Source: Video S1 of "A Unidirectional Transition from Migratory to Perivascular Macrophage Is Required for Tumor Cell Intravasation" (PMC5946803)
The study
The authors label, deplete and film macrophages in mammary tumours of MMTV-PyMT mice to ask how macrophage subtypes with different locations and behaviours relate to one another.

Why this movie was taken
It is an example of myeloid cell behaviour in a living tumour. The mouse is a MacGreen-PyMT animal, anaesthetised, with the tumour surgically exposed and imaged by multiphoton intravital microscopy. Light blue: tumour cells (fluorescent protein, probably eCFP). Red: blood vessels, filled with injected 2 MDa Texas Red dextran. Green: Csf1r-expressing myeloid cells, including macrophages (EGFP). Dark blue: collagen fibres. Single panel, 512 by 512 pixels, 25 frames; no clock or scale bar is visible in the frames supplied, and the frame interval is not stated. The main text also cites this video for red DiI-labelled cells, but the video's own legend and the frames fit red as vessels.

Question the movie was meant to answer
Where are the Csf1r-EGFP cells relative to tumour, vessels and collagen, and how do they behave over time?

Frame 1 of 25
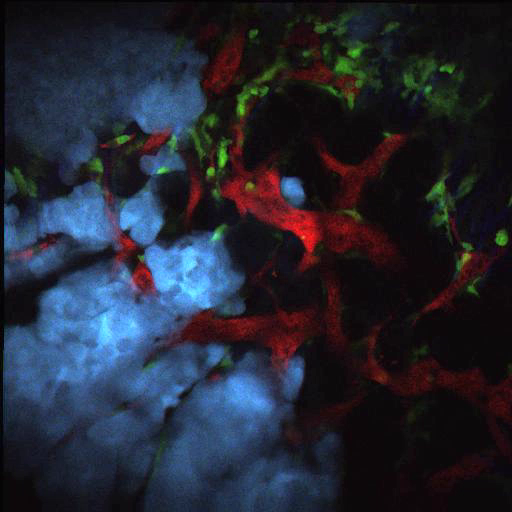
The tumour is organised as packed epithelial nests bordering a vascularised stroma, and most Csf1r-EGFP myeloid cells sit in that stroma rather than inside the nests. MMTV-PyMT drives mammary epithelium to form these lobules. Csf1r is the CSF-1 receptor, which supports macrophage survival and differentiation, but its reporter also marks monocytes and some other myeloid cells, so EGFP alone does not identify a macrophage subtype. From other work, circulating monocytes enter such tumours and become macrophages, some motile, others settled along vessels.

The myeloid cells crowd a stromal region beside the nests, where rounded and elongated forms mix, and others lie along vessel walls. A few occupy nest edges and the narrow clefts between lobules. One rounded cell overlaps a wide vessel; it could be in the blood or just above or below it. The 2 MDa dextran is largely confined to branching vessels, so there is no gross leak. Large dark rounded spaces framed by vessels and myeloid cells are probably fat-pad adipocytes, which carry no label. Collagen signal is faint, mostly among the stromal myeloid cells.

One frame gives position, not behaviour. The movie will test which cells migrate, which stay put while extending processes, and whether these differences follow location.

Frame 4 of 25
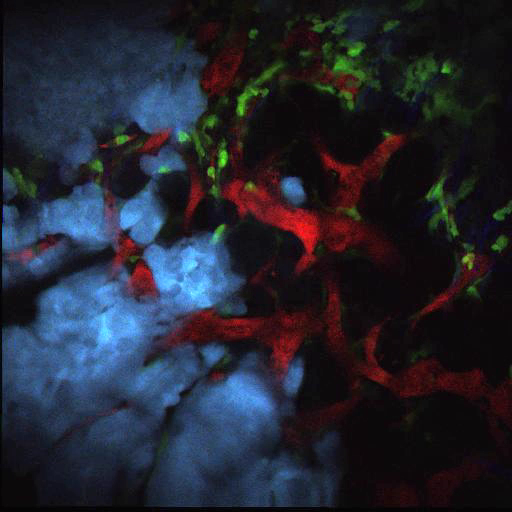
Over these few frames most Csf1r-EGFP cells hold their positions, while a few near vessels and nest borders change shape or place. One is a small myeloid cell in the cleft between a nest and a narrow vessel. It starts as a compact body against the nest, then reaches across the gap toward the opposite side over successive frames. This is probably protrusion or crawling through the perivascular space, driven by actin.

A cell at the border of an upper nest, thin and upright at first, rounds up into a bright body by frame 4 without leaving the border. In the outer stroma a second cell enters from beyond the field at frame 3 and lies fully inside it by frame 4, next to one seen earlier; this looks like crawling, since its neighbours keep their places. At the nearby vessel end a third cell shifts across the tip and compacts. Parts of the wide vessel fade meanwhile, so some brightness changes may come from focus.

The rounded cell overlapping that vessel stays in place, which argues against free flow in blood; it is probably attached to the wall or just outside it. The cell capping a nest edge also stays put. Tumour nests show no rearrangement.

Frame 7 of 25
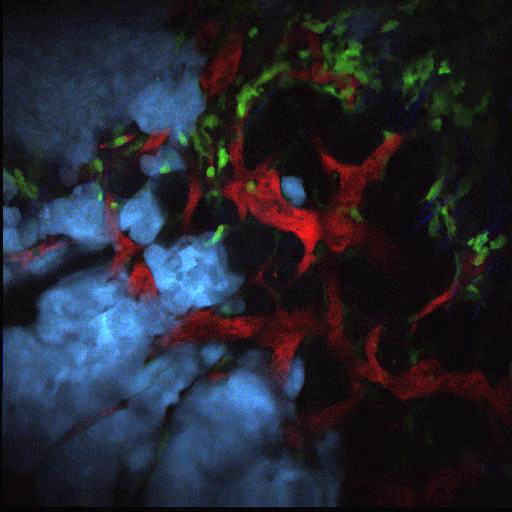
Myeloid cells behave differently according to where they sit, and one now clearly travels. In the outer stroma the Csf1r-EGFP cell that had entered beside its neighbour crawls about one cell length toward the end of a vessel over frames 5 to 7. It elongates on the way and by frame 7 touches the myeloid cell already lying on that vessel end. Another myeloid cell a short way along the same vessel does not move, so drift of the tissue cannot explain the approach. Collagen fibres sharpen nearby, which affects brightness more than position. What draws the cell there is not reported.

The cell capping the nest edge stays anchored while its compact body lengthens, and by the end a thin extension lies along the tumour surface. This is probably actin-driven probing rather than migration.

Beside a narrow vessel between nests, a small cell shows at the nest border first, then a second, rounded cell appears on the vessel in a single frame. It could have crawled in or arrested from blood, but no path is visible, so entry from another depth is equally possible.

The rounded cell on the wide vessel still holds its place, even as that vessel's dextran signal recovers. The earlier fading was therefore probably a focus effect, not lost perfusion. The tumour nests remain stable.

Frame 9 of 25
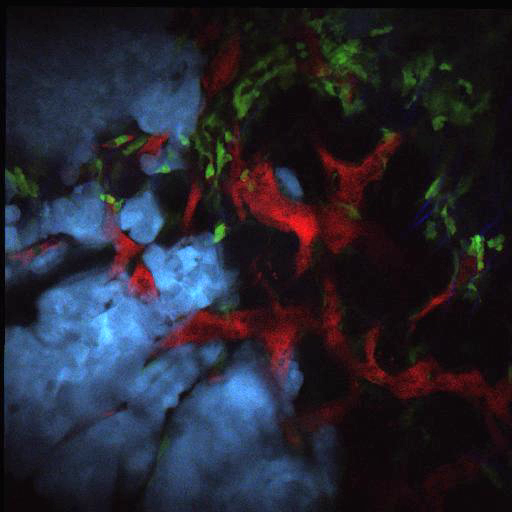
The Csf1r-EGFP cells at fixed sites keep remodelling without leaving them. The cell capping the nest edge loses the thin extension it had laid along the tumour surface and becomes compact again by frame 9, its body still at the same spot. That fits a cycle of protrusion and retraction, so it supports probing over migration.

On the narrow vessel between nests, the two small cells become larger and brighter and now nearly touch across the vessel's tip, perhaps by spreading along its wall. At the outer stromal vessel, one myeloid cell now appears drawn out along the vessel's side, consistent with perivascular alignment. On the wide vessel, a second small body appears beside the long-resident one, either a neighbour or part of the same cell.

These changes need caution: tumour cells and vessels also change outline in frame 9, which suggests the tissue moved in depth. The nests otherwise stay in place, and dextran remains within the vessels.

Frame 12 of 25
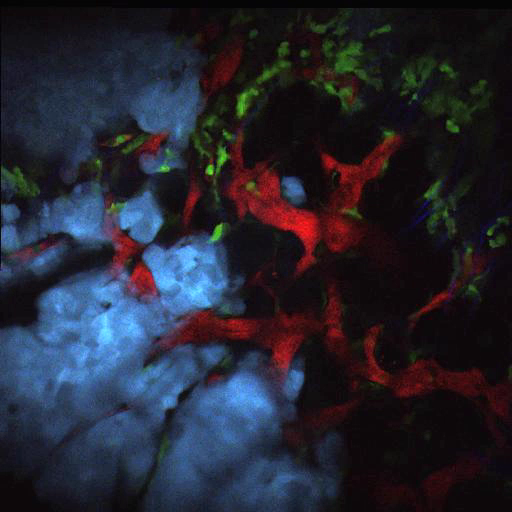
The gathering at the outer stromal vessel breaks up as its myeloid cells take separate paths. The Csf1r-EGFP cells form a chain across the vessel end in frame 10. By frame 11 one has drawn out and moved away obliquely, beside a collagen strand, and in frame 12 it is thinner and farther out. Another stays at the tip and stretches down over the dextran-filled vessel, while the rounder neighbour holds its place. Exact identities through the crowded frame 10 are uncertain, but this fits active crawling after a brief contact. Higher in the outer stroma, a small bright cell moves to the lower border of a group of dim, spread myeloid cells that do not move.

The nest-edge myeloid cell goes through a second probing cycle: compact at first, it stretches a process along the tumour surface in frame 11 and has pulled it back by frame 12, with its body barely moved. Repetition at one anchored site strengthens the case for surveying over migration. The pair on the narrow vessel changes outline from frame to frame.

On the opposite edge of that nest, a lobe of tumour cells loses signal from its interior and keeps a faint rim; whether it sinks out of plane or is changing itself is unclear. The wide-vessel resident stays put. Dark streaks aligned with a vessel's axis in frame 12 may be flowing erythrocytes, which exclude dextran.

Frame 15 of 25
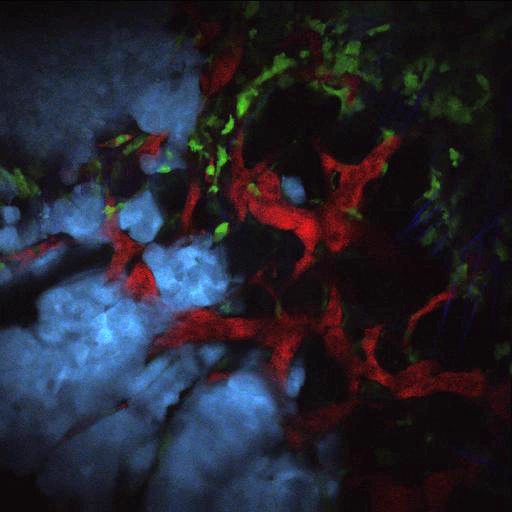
Several compact Csf1r-EGFP cells now migrate through the stroma while larger or vessel-bound ones stay still, so two behaviours run side by side. The small bright cell that had reached the lower border of the dim upper group leaves it and crawls steadily toward the collagen bundle, about one cell length over frames 13 to 15. A second body brightens just above the myeloid cell lying on that bundle and joins it by frame 15. The cell on the outer vessel's end slides down along the vessel, and another enters the outer stroma near the edge of the field. Collagen sharpens and that vessel's end fades, so the plane is also shifting, but the displacements exceed any movement of fixed neighbours.

In the stromal strip between the upper nest and the large presumed adipocyte, two bright compact bodies appear, one beneath the arched myeloid cells in frame 13 and one on the nest side in frame 14. The older branched profiles dim but persist beneath them, so these are probably arriving cells rather than retracted ones.

The nest-edge cell makes a third, smaller probing cycle: it lengthens along the tumour surface in frame 13, then shortens into a compact oval by frame 15 without leaving its site. The wide-vessel resident remains in place. A small myeloid signal emerges and persists where a fine vessel meets a wider one, consistent with perivascular positioning. The nests stay largely stable.

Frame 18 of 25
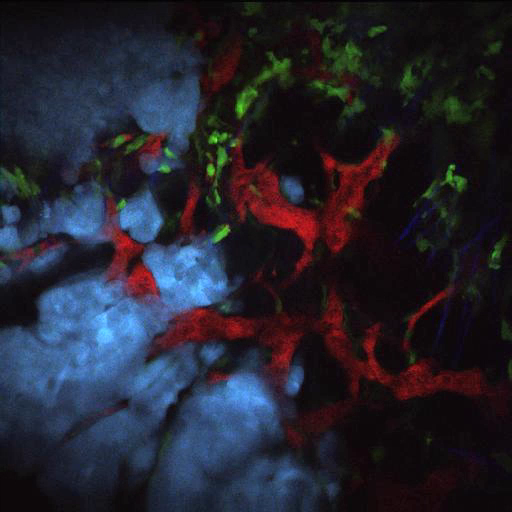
Migrating myeloid cells meet: the compact Csf1r-EGFP cell coming through the outer stroma reaches the cells on the collagen bundle. It is a separate body in frame 16, forms one continuous bright profile with them in frame 17, and in frame 18 makes a forked shape. The fork is therefore probably two cells in contact rather than one branching cell. Farther out, near the margin of the field, an elongated cell advances roughly parallel to the collagen fibres by nearly a cell length between frames 16 and 17. Another lengthens toward the outer vessel.

In the stromal strip the two bright bodies close in on each other step by step and join by frame 17, which shows short-range crawling and not just a change of focus. The lowest cell in the chain branches and lengthens toward the nest-edge cell.

The nest-edge cell starts a fourth probing cycle: its compact oval tapers toward the tumour in frames 16 and 17, and by frame 18 it is a narrow rod along the nest surface, still at its site. The wide-vessel resident is still there, elongated, in frames 16 and 17, then nearly fades; since the vessel's outline changes too, depth shift is as plausible as departure. On the narrow vessel between nests, the paired signal resolves to one compact body against the nest. The nests stay largely stable.

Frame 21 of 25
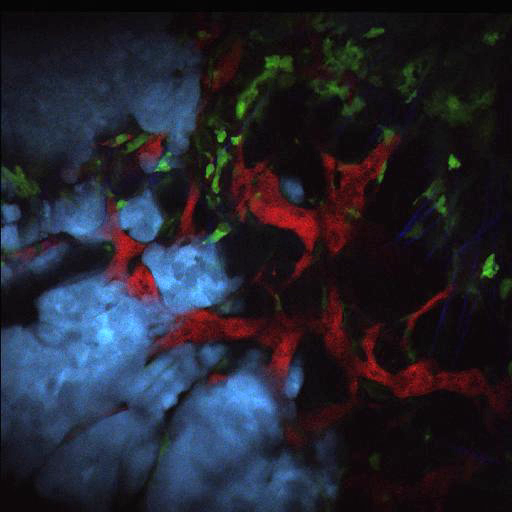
The myeloid cells that met beside the collagen part again. In frame 19 the forked profile resolves into two compact Csf1r-EGFP cells about one body length apart. The lower one then crawls back onto the fibre bundle by frame 21, while the upper one stays near the meeting point and rounds up, standing apart. The contact was therefore brief; whether the cells exchanged signals cannot be read from EGFP. An elongated cell near the margin keeps advancing in one direction, by about a cell length per two frames at first and then more slowly, and shortens by frame 21. This is the most persistent crawl so far. Its brighter neighbour spreads from a thin profile into an irregular body and shifts slightly toward the fibres.

A myeloid cell flattened on a branching vessel lengthens along the wall in frames 20 and 21, consistent with perivascular crawling or spreading.

The nest-edge cell stays anchored and probing: it shows a fine process in frame 19, less of one in frame 20, and a tapered tail along the tumour surface in frame 21. In the stromal strip, the cluster tightens into one compact body while a second brightens against the adjoining vessel; it could have stepped across or come into plane. On the wide vessel only a small bright dot remains beside the resident's former place. Vessels and nests keep their arrangement.

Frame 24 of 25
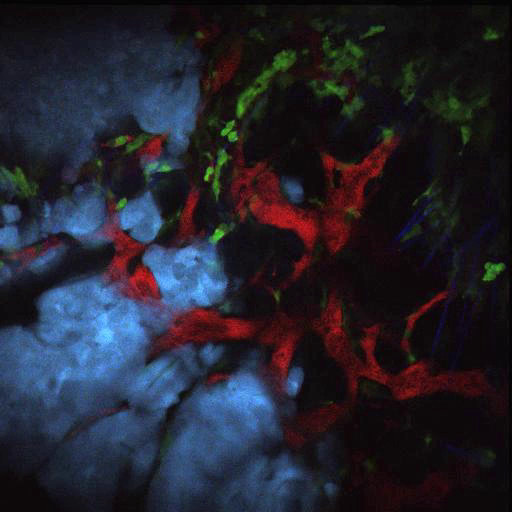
A myeloid cell in the outer stroma migrates away after its contact at the collagen. The compact Csf1r-EGFP cell that stood apart at frame 21 moves stepwise away from the collagen bundle, by more than a cell length over frames 22 to 24, stretching and then trailing a thin tail pointing back to where it came from. Nearby fibres and vessels keep their positions, so this is probably polarised, actin-driven crawling, although tilting out of the plane may explain its dimming. Its former partner merges with the dim cell lying on the fibres and can no longer be told apart. The cell that had been advancing along the margin reaches the edge of the field in frame 22 and is gone by frame 23, so it probably crawled out of view. The bright cell near it draws in its tapered end and becomes a compact, lobed body.

The nest-edge cell again loses its tail by frame 24 while staying anchored. In the stromal strip, the compact body and the one beside the vessel come together in frame 23.

The myeloid cell flattened along the branching vessel persists in frame 22 but is gone by frame 23, through departure or a depth change. In a vessel between nests, a bright spot appears only in frame 22; it might be a passing blood leukocyte, but one frame cannot establish that. The nests remain largely stable.

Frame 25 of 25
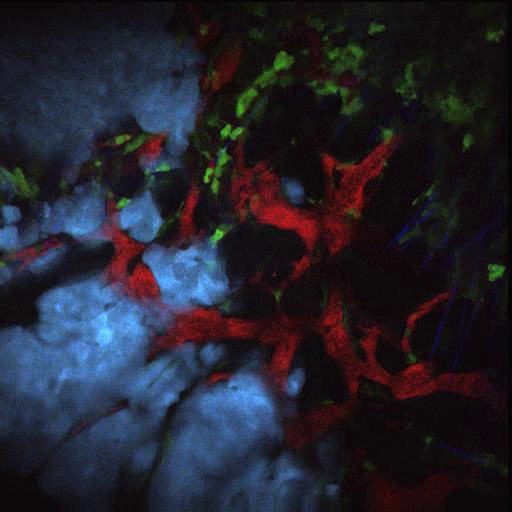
Myeloid cells in the stroma keep remodelling over this last step, mostly toward rounder shapes. The cell that had crawled away from the collagen stops advancing, slips slightly back and draws in its pointed tail to become a compact oval, and the lobed cell near the outer margin shortens, probably by actomyosin-driven retraction. In the stromal strip, the small clustered bodies separate slightly, so their contact was brief. The nest-edge cell stays compact at its site, with no new process toward the tumour.

Beside the collagen, thin Csf1r-EGFP profiles remain on the fibres. They belong to cells that stayed there, and do not weaken the migration of the cell that left.

Across the movie, myeloid cells favour stroma, vessel walls and nest borders. Large or vessel-bound cells mostly hold position while reshaping. A minority of compact cells crawl one to several cell lengths, mainly in the outer stroma near collagen and vessels, meeting and parting from others on the way. EGFP alone cannot show whether these behaviours belong to distinct macrophage subtypes; monocytes and neutrophils carry this reporter too (PMC5834790).

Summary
The tumour has a stable framework: packed epithelial nests, dextran-filled vessels, and a stroma with large unlabelled spaces, probably adipocytes. Csf1r-EGFP myeloid cells sit mainly in the stroma, along vessels and at nest borders, and show two behaviours. Real time is unknown, so timing is by frame.

Most large or vessel-bound cells stay put and reshape. One at a nest edge extends a process along the tumour around frames 7, 11, 13 and 17 to 21, and retracts each time. A cell overlapping the wide vessel holds its position through frame 17, then fades; depth change could explain this. A few compact cells crawl. One approaches a vessel end over frames 3 to 7, touches the cell there, and the group disperses by frame 12. Another crosses the outer stroma in frames 10 to 16 to cells on a collagen bundle. Two compact cells part there at frame 19, one onto the fibres and one away by frame 24. A third crosses the margin in frames 14 to 22, about three cell lengths, beside a myeloid cell that barely moves. In the stromal strip two bodies converge by frame 17. Nests barely reorganise, though one nest-edge lobe loses most of its signal. Dextran stays largely within vessels, so there is no gross leak.

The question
The movie answers it largely. Location is clear in the image plane: Csf1r-EGFP cells concentrate in stroma, with others along vessels, at nest borders and near collagen; few appear inside nests, although fluorescence in dense nests may be harder to detect at depth.

On behaviour, anchored probing is well supported at the nest edge (frames 7 to 25), and migration is well supported in the outer stroma (frames 3 to 7, 10 to 16, 14 to 24), where cells move several times farther than fixed neighbours. It is probable in the strip (frames 14 to 17). A companion movie of the study with tracks drawn on it shows a similar split: vessel-side tracks stay put while several stromal ones travel. The plane drifts slowly toward collagen, so appearances and fading alone prove little. Absolute speeds, extravasation and macrophage subtypes cannot be determined.

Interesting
1. Compact cells meet others on collagen and at a vessel end, then part. They may be exchanging signals, or simply sharing a track. The meetings are clear, their purpose is not. The migrants could be monocytes, macrophages or neutrophils, which all carry this reporter (PMC5834790); Ly6G and CCR2 labels would separate them.

2. The nest-edge cell repeatedly extends along tumour cells without leaving. It may be surveying them or taking up debris. I am fairly confident of the shape cycles, but not of their function. A membrane reporter, a phagocytic-cargo reporter and CSF1R inhibition could test this.

3. A rounded myeloid cell stays on the wide vessel through frame 17. It could be a perivascular macrophage or a monocyte adhering inside the lumen. Its persistence is clear, its side of the wall is not. Endothelial labelling in three dimensions would place it; blocking integrins would test adhesion.

4. A small tumour-cell body lies beside the wide vessel, apparently apart from the nests, in frames 1 to 25. It stays in place but its visible area shrinks by about two thirds, so it is probably the tip of something sliding out of plane. Invasion is only a guess; deep z-stacks would show whether it is connected.

